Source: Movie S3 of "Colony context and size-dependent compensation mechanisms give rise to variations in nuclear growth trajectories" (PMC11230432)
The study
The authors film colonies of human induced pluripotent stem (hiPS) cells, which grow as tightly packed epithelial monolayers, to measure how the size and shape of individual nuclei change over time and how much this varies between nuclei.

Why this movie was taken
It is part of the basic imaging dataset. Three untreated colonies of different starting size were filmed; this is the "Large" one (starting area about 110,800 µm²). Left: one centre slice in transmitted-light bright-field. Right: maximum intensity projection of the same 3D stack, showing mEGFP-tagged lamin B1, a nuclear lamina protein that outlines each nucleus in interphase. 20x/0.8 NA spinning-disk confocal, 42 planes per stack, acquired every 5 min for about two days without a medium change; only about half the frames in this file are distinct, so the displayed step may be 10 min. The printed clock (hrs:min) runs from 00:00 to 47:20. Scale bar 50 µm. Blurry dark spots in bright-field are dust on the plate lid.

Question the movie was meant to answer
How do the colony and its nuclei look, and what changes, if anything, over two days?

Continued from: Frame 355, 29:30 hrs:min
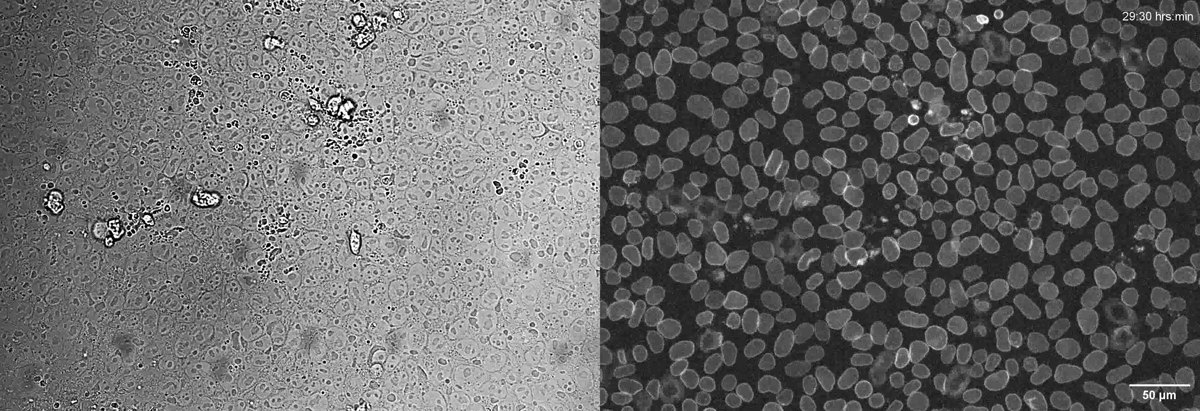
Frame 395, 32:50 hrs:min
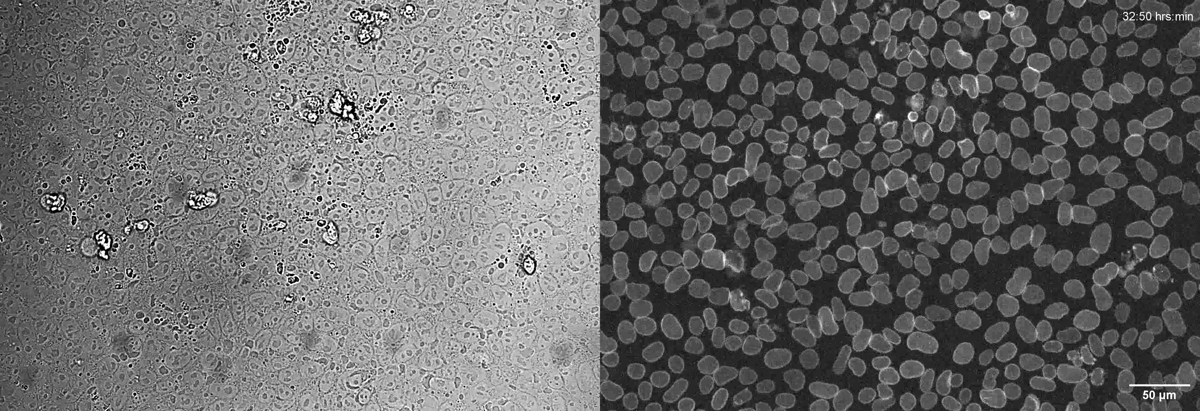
Many cells caught in mitosis at 29:30 finish dividing, but the sheet keeps losing others. The left interior's lamin B1 hazes have largely given way to small, closed nuclei by 30:35, and far fewer hazes remain by 32:50, so this wave of division is probably ebbing. In the central interior, one cell's haze around a dark centre at 30:05 elongates by 30:35; two small, rough nuclei lie there by 31:10, fitting daughters rebuilding their envelopes.

Death repeats its earlier order in the lower left, where broken, bright lamin B1 at 31:45 precedes dark granules by 32:15. In the right interior, diffuse, patchy lamin B1 at 32:15 becomes fragments by 32:50, with a new refractile body amid granules, probably an expelled dying cell. Below it, another haze persists from 31:45 to 32:15, then looks broken; failed mitosis is possible, but untidy reassembly is too. Granules now dot more of the sheet, suggesting loss may outpace clearance, yet neighbours keep it closed without clear crowding.

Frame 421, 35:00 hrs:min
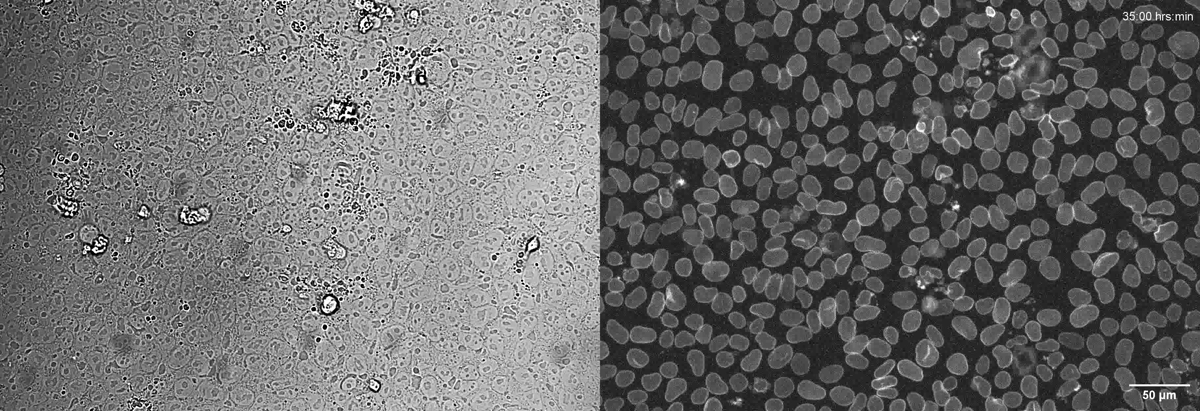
The sheet loses several more cells in separate places, with the largest loss in the upper interior, where dying and dividing cells are again mixed. Bright, broken lamin B1 and hazes appear there together by 33:55, and dark granules follow by 34:15, fitting apoptosis. In the lower interior, a refractile, rounded body appears by 33:35 with patchy lamin B1 nearby, then persists as granules gather around it. It is probably a dying cell being expelled, though failed mitosis is not established. Compact lamin B1 also appears in the left interior by 34:15 and near the centre by 34:40; granules lie at both places by 35:00.

Division still works beside these losses. One upper-interior nucleus is crumpled at 33:55-34:15, becomes a haze around a dark centre at 34:40, and gives way to small, rough nuclei by 35:00, probably daughters rebuilding their laminae. Neighbours keep the sheet closed, with no clear net change in spacing.

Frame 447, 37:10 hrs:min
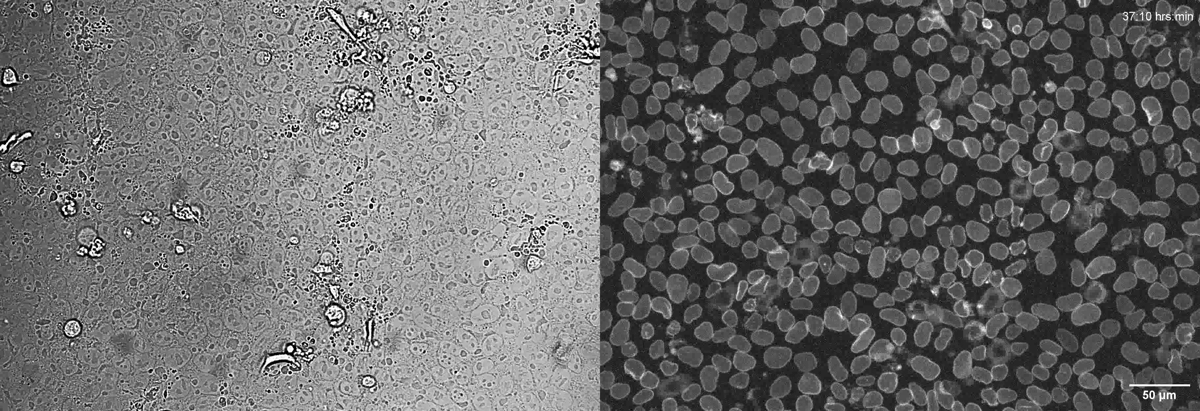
The sheet is now losing cells faster, or keeping more of what it loses. New refractile bodies appear in several separate places between 36:05 and 37:10: at the far left, in the lower left and lower interior, and along the upper interior. The one in the lower interior is angular at 36:25 and a curved sliver by 36:50. Such elongated forms suggest expelled cells deforming on top of the sheet, possibly not all dead at first, though settling debris is possible. In the upper left interior, bright lamin B1 fragments lie beside dark granules by 37:10, fitting apoptosis. With several sites affected, a shared stress such as ageing medium or light exposure becomes more plausible, but is unproven.

Division still works. The upper-interior haze of 35:00-35:20 gives way to crumpled nuclei by 35:45-36:05, smoother by 36:25. Below, a nucleus stays creased from 35:45 to 36:25, turns patchy at 36:50 and is a haze around a dark centre at 37:10, so creasing can precede lamina dispersal by an hour. The sheet stays closed, without clear crowding.

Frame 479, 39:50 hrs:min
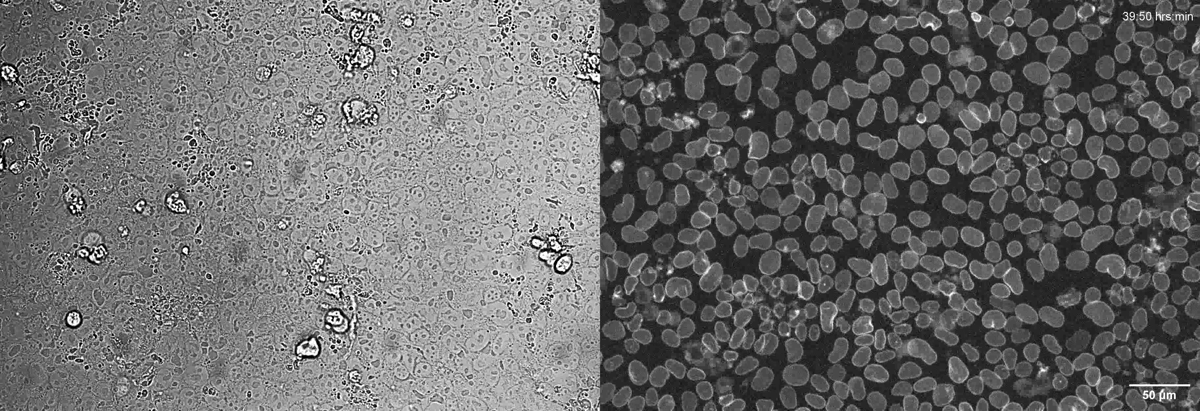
The sheet sheds dying cells while many others divide, and loss is now concentrated in the upper left interior. Dark granules spread widely there from 37:35, with broken lamin B1 among them, fitting several apoptotic deaths. Granules in the upper right interior thin out meanwhile, so clearance or drift is still working.

The sheet also stops loosening and begins to tighten: over the whole field nuclear density rises about a tenth, most clearly in the lower right, where it climbs by about a quarter. With no bare substrate left in view, new daughters probably add to the packing, though cells moving in could contribute.

One right-interior nucleus shows that creasing does not always lead to division. It stays folded from 37:10 to 39:05, collapses into a compact, intense mass at 39:15 and is bright fragments by 39:25, with no haze in the frames between; refractile bodies gather there by 39:50. It probably died in interphase or at the very start of mitosis. Nearby, a haze around a dark centre at 39:25 becomes two faint discs by 39:50, probably daughters.

The curved sliver in the lower interior rounds into a compact body by 38:55, favouring a deformable expelled cell over inert debris. Patches of small nuclei mark recent divisions, and the sheet stays closed.

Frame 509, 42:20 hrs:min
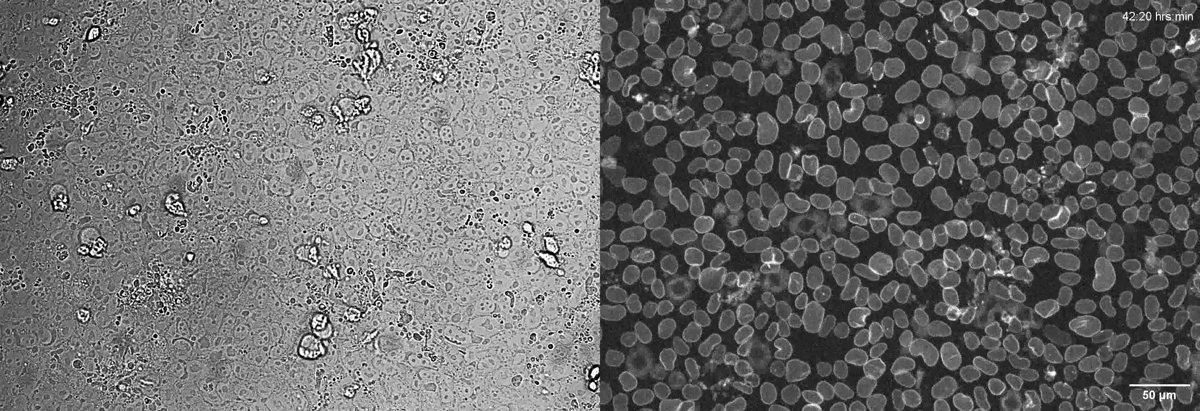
The sheet loses cells at new sites while another round of mitoses gathers, so proliferation and death still run in parallel. In the lower right interior, lamin B1 looks patchy beside a mitotic haze at 41:05, then breaks into bright fragments that scatter by 42:20. Because the two overlap, a failed mitosis cannot be separated from apoptosis next to a dividing cell. In the upper right interior, lamin fragments precede dense dark granules by 41:55-42:20, the usual apoptotic order. Another granule cluster grows in the lower left, where many small nuclei suggested recent divisions, so some new daughters may be dying.

Nearby, one nucleus is crumpled at 39:50 and a haze around a dark centre at 40:15; small nuclei lie there by 40:40, showing normal mitotic speed persists. About eight hazes mark dividing cells at 42:20. Another right-interior nucleus stays indented for two hours without dispersing its lamina, so indentation alone does not signal division. Central nuclei shrink in projection from about 184 to 170 µm² although few cells are added there, so they are probably becoming taller as the packed sheet thickens, with small new daughters contributing. Upper left granules become rounder and more separate, fitting clearance, and the sheet remains closed.

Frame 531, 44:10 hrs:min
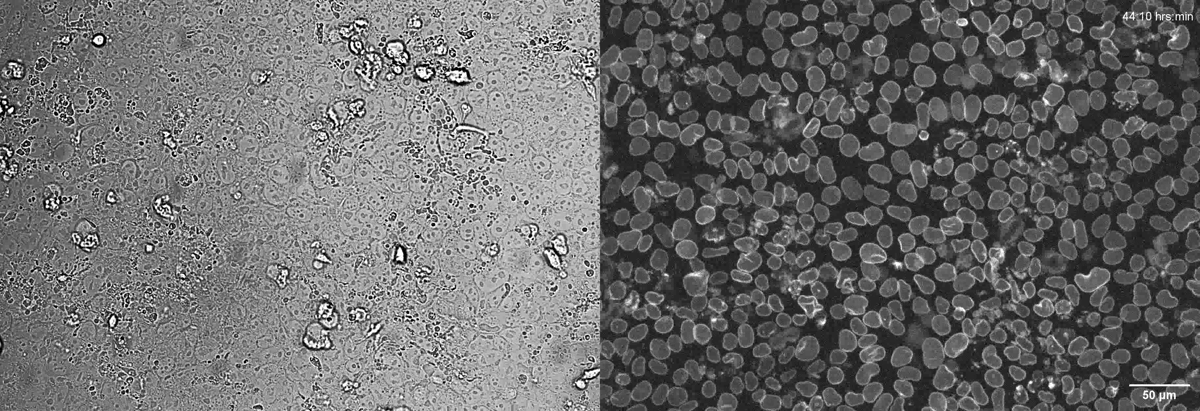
The sheet loses another group of cells in its upper right interior while mitosis still runs at normal speed beside them. Lamin B1 there is broken into bright clumps by 43:15 and scatters further by 43:50, when dark granules spread through the same region, again fitting apoptosis. A refractile, curved form appears among the granules at 43:50 and persists, possibly an expelled, deforming cell. More rounded refractile bodies collect in the upper interior from 42:40, so remains are building up there faster than they clear.

Just left of these deaths, one nucleus is crumpled at 43:15, a haze around a dark centre at 43:35, and gives way to small, patchy lamin B1 by 43:50, probably reassembling. Few hazes remain at 44:10, so the round of mitoses seen at 42:20 has mostly ended, leaving many small nuclei. The typical central nucleus is now about 152 µm² in projection, a tenth less than at 42:20, and the height map of the same colony shows nuclei growing taller, from about 5.6 to 6.0 µm. New daughters explain part of this; the rest fits cells narrowing and standing taller as the sheet crowds.

A small, intense lamin ring slides off the nucleus beneath it by 43:35, supporting a loose dead remnant. The sheet stays closed.

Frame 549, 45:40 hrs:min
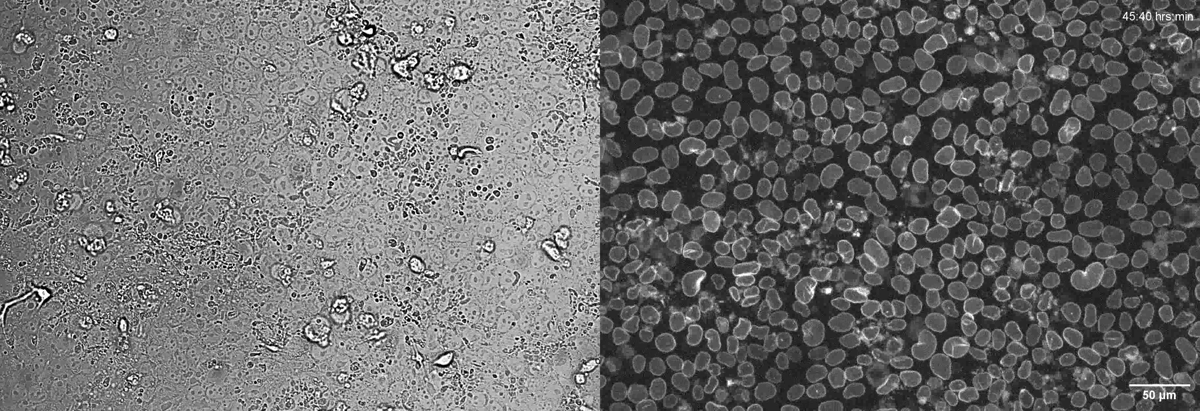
Cells lying on top of the sheet now move more openly. Near the left edge, a rounded refractile body present at 44:25 spreads by 44:40 and is branched by 45:10. The curved form among the upper right granules becomes Y-shaped by 44:55, then curved again by 45:40. Passive debris would hardly extend and retract arms this way, so these are probably surviving expelled cells probing for a hold, like the star-shaped one that followed a failed mitosis near 18:25, though their identity is unknown.

Beneath them, the upper right deaths give way to partial clearance: the granules become rounder and more separate and the lamin B1 scatter thins, though a few compact, bright pieces remain. In the left and lower interior, small nuclei and lamin fragments stay mixed, with granules still widespread. Packing is tightest in the lower left, where density rises from about 30 to 34 nuclei per 10,000 µm², and the height map shows nuclei still growing taller.

A large right-interior nucleus stays smooth until 45:10, then wrinkles and shrinks by 45:40; early mitosis and death are both possible. Nearby, a large nucleus stays deeply indented throughout, again without lamina dispersal, possibly after an earlier failed division. The sheet remains closed.

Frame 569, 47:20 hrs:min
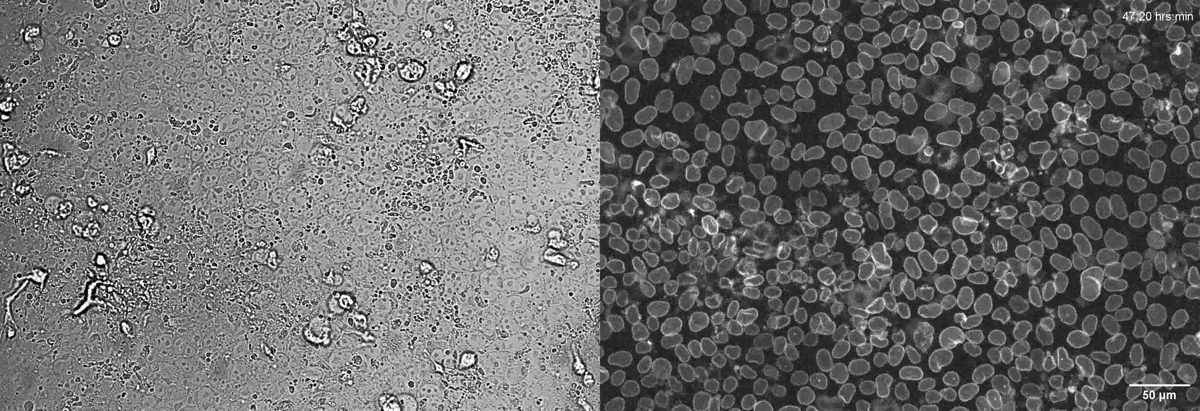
The sheet ends the movie closed, still dividing and still losing cells, and now crowded. Central nuclei are back to about 138 µm² in projection and 32 per 10,000 µm², close to the first frame, and denser still in the lower left; the height map of the same colony shows them tall again, at about 6.3 µm. With no free substrate in view, added cells can only pack more tightly, so nuclei probably narrow and rise with their cells.

More mobile cells lie on top. In the lower left interior, a refractile, lumpy body stands out by 47:05 and is elongated and branched by 47:20. The left-edge cell swings its arm around and lengthens it, the upper right form branches again, and a spindle-shaped body in the lower interior rounds up. These changes support living, expelled cells, though some overlying clumps barely change and are probably dead.

Mitosis remains fast: in the upper interior, a haze of lamin B1 around a dark centre at 46:15 leaves two slim, faint nuclei by 46:30. Other hazes follow through 47:20. In the upper right interior, crumpled laminae become bright and broken by 47:20, so deaths probably continue there, though mitotic entry is possible.

Over two days, the colony has spread and thinned, filled the field, then thickened again, while visible death has accumulated from mid-movie.

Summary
These stem cells form a closed epithelial sheet that first spreads and thins, then fills the field and thickens again while cells divide and die. Edge cells crawled outward, and interior nuclei spread apart and broadened from about 142 to 198 µm² in projection by 24:50; the authors' height map of this colony shows them flattening from about 6.9 to 4.8 µm by 27:10. The upper right margin retracted about 20 µm by 08:20, then recovered; by 17:10 the colony nearly filled the field. Packing stayed level until about 37:00, then rose: by 47:20 nuclei were back to about 138 µm² and 6.3 µm tall. Mitosis kept its pace: lamin B1 crumpled, dispersed as a haze around a dark centre, and small closed nuclei followed, usually within about an hour (19:40-20:30, and similar steps at 46:15-46:30). Death was sparse early and widespread from about 16:00. Bright, broken lamin B1 usually preceded dark granules, fitting apoptosis, while some cells were lost in mitosis (17:15-18:00, 19:55-21:20). Granules thinned in places, but remains accumulated by 37:10. Neighbours left no lasting hole.

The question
The movie shows an expanding colony becoming a field-filling sheet (00:00, 13:30, 24:50) of mostly smooth, round-to-oval interphase nuclei of widely varying size. What changes is packing: central density falls from about 35 to 23 nuclei per 10,000 µm² by 19:40, stays near 25, and climbs to about 32 by 47:20, with projected nuclear area doing the opposite. Crowding is strongest in the lower left at the end. By 37:10 and 47:20 debris is widespread, and patches of small, irregular or broken nuclei lie among many still-smooth ones. Height and volume cannot be read from this projection alone; heights come from the companion movie, and late remains obscure some nuclei. The cause of rising death is not shown. The two smaller colonies, also filmed for two days, carry far less debris at 37:10 and gain clusters only late, after filling the field. Clock time alone is therefore a poor explanation, and colony size, medium use or packing deserve attention. Death here began to rise before packing did, so crowding is not its only cause.

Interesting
First, three giant nuclei of about 420-450 µm², over twice the typical size, entered mitosis with wide lamin B1 hazes and gave way to refractile bodies (16:50-17:35, 17:15-18:00, 19:55-21:20). They may be polyploid cells whose abnormal spindles lead to expulsion; abnormal mitosis readily kills human pluripotent stem cells [PMC6411485]. I am fairly sure of the sequence, not of the ploidy. Labelled chromosomes, a caspase reporter and DNA-content measurement would test it.

Second, bodies on top of the sheet took star-like shapes as early as 18:25 and extended, branched and retracted at 44:25-47:20. They may be living, expelled cells that could reattach; I am moderately sure they are alive, but their origin is mostly uncertain. Viability dye, a membrane label and backward tracking would help.

Third, creased nuclei had different fates: one divided after about an hour (35:45-37:10), another stayed folded until 39:05 and collapsed within 20 minutes without a haze, and an indented one stayed intact for two hours. Creasing may reflect delayed mitotic entry, damage or mechanical load. I am fairly sure the fates differ, unsure why. Cell-cycle and DNA-damage reporters, with reduced light and refreshed medium as controls, would separate these.

